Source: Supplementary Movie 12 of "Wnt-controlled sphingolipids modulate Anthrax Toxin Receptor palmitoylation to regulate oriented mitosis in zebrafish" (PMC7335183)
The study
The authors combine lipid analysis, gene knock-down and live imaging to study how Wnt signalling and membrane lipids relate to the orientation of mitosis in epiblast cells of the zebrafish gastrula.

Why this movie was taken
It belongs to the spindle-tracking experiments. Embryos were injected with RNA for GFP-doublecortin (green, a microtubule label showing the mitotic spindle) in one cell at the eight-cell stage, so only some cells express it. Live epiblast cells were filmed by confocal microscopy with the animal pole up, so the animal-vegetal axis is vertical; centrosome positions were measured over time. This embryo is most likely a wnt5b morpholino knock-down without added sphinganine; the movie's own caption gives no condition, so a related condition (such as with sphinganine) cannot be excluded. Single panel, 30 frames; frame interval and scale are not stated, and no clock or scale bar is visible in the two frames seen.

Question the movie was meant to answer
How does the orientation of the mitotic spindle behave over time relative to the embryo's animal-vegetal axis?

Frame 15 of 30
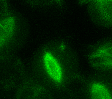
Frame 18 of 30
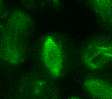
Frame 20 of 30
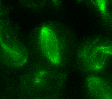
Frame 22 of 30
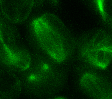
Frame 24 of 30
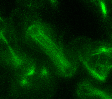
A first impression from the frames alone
A dividing neighbour appears to turn right across the animal-vegetal axis during anaphase and furrowing. Seen: at frames 16-17 this cell's spindle still leans roughly 30° to one side of animal-vegetal. At frame 18 its stretched array lies nearly along the axis. At frames 19-20 the central bundle leans the other way, by roughly 20° and then more, and the later bridge keeps that opposite tilt. Earlier notes followed its stage but not this reversal. Inference: anaphase or the furrowing cell reorients by 50° or more, a larger turn than the tracked cell makes. Control spindles in another system stop rotating at anaphase, so this would be unusual. The central bundle is only part of the cell, and the edge of the view cuts it, so bending of the bundle could exaggerate the turn.

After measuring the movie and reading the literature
One dividing fish cell swings during anaphase
In a zebrafish gastrula, probably one with reduced Wnt5b, one dividing cell swung its body and division axis by roughly 55 to 65 degrees in the plane of view while it was separating its chromosomes and pinching in two; what caused the swing is not known.

What cannot be tested comes first. There is no depth stack, no membrane or cortex label, and no spindle-label control movie, so neither the cause of the turn nor its dependence on Wnt5b can be decided here.

What is seen, in one cell: the neighbour at the upper left of Movie 12 changes the side to which it leans while dividing. Its spindle is at +33 degrees from the animal-vegetal axis in frame 17, +10 in frame 18, -24 in frame 19 and about -50 in frames 20-21; the later bridge lies at about -30 to -45. The first reader worried that only the central bundle bends. The poles move from +32 to +5 between frames 17 and 18 without coming closer (47-48 pixels), the cell body turns from about +26 to -14 by frame 19, and both bridge halves lie on the new side. Against this, the body turns less (about 40 degrees) than the bundle (about 57), the bridge is bent, and the left edge clips the cell. I take 55-65 degrees for the axis and do not rely on the -50 peak. Image rotation is excluded: the tracked cell turned the other way over frames 16-19, then about 31 degrees itself over frames 19-24. Tilt in depth remains possible after frame 18.

Does it recur? In Movie 3, a wnt5b morphant, 1 of 12 clean divisions turned about 45 degrees before the authors' arrow appears and about 60 in all. Its plate looks round just before, so tilt may add to that. In Movie 8, probably the control morphant, 0 of 24 turned more than 23. The first comparison gave 3 of 12 against 0 of 24 at 25 degrees or more, p=0.03. Two of those three depend on angles between sisters still 7-12 pixels apart; a recount by hand from a check, starting at 15 pixels, leaves 1 of 12 against 0 of 24, p=0.33. One embryo stands for each condition. A Wnt5b effect is therefore not shown. The rescued cell of Movie 13 changed little.

The paper plots seven morphant spindles as random and marks no anaphase; it scores one angle per division. In Movie 3 the arrow appears on the turning cell after most of its turn, so for that one cell the score depends on timing.

The nearest known result is whole-cell turning driven by the cytokinetic ring in worm embryos and mouse zygotes, followed by telophase correction in mouse epidermis. What is left as new is the setting only. The authors' earlier spindle paper was not opened. The next test is to track both poles and the membrane in three dimensions, from anaphase to telophase, across several control and morphant embryos.

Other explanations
(1) Bundle bending: certainly adds at f20-21 and the bridge is visibly bent later; unlikely to explain the pole and body turn at f17-19; about 12% as main cause. (2) Two cells confused: outline, brightness and stage run on through f16-20; about 5%. (3) Tilt in depth projected as rotation: pole length argues against it only at f17-18; untestable later; about 18%. It may also inflate the Movie 3 case, where the plate looks round at f34 and the first separation is short, 14 px. (4) Image rotation: excluded. (5) Loss of Wnt5b loosens the axis: first comparison 3/12 versus 0/24 turning at least 25 deg, Mann-Whitney p=0.017, Fisher p=0.03. But two of those three start when the sisters are only 7-12 px apart. Recounting by hand from a check with separation of at least 15 px gives 1/12 versus 0/24 (Fisher p=0.33), medians about 10 versus 5.5 deg. So a condition effect is not shown.

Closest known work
Nearest: PMC11194556 (passages opened), the cytokinetic ring rotates the whole cell in the C. elegans AB cell (47 deg mean in controls of the myosin test) and in compressed mouse zygotes. Same: whole-cell turn in anaphase/furrowing. Differs: cells in a shell, measured cause. PMC6959978 (passages opened): telophase correction in mouse epidermis, 30-40% of divisions start oblique and reorient; differs: apical-basal, toward a set axis. PMC7394549 (passages opened): chiral flows skew the spindle about 20 deg in worm cytokinesis. PMC3332010 (abstract only): in-plane spindle dynamics during epiboly. Castanon 2013 (ref 5 of the source), the authors' earlier spindle-rotation paper, was not found or opened and could already show this. Left as new: only the setting, a zebrafish epiblast cell in a probable wnt5b morphant.

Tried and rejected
Frame rotation, splicing and repeated frames: rejected. Structure tensor at f13-18: unreliable. A first and a peak-based detector missed visible divisions in Movie 8, so those null results were not used; the looser component detector found 24 clean tracks in Movie 8 and recovered the turn seen by eye in Movie 3. Counted tracks were chosen afterwards by a final separation of at least 28 px; dropped short-separation tracks include apparent changes of +39 and +26 deg in Movie 8 and -33 and +124 deg in Movie 3. White arrows in Movie 3 were not masked and can bias late angles. Only the Movie 3 turn was checked by eye. My first report's hint of a morphant-control difference is withdrawn.

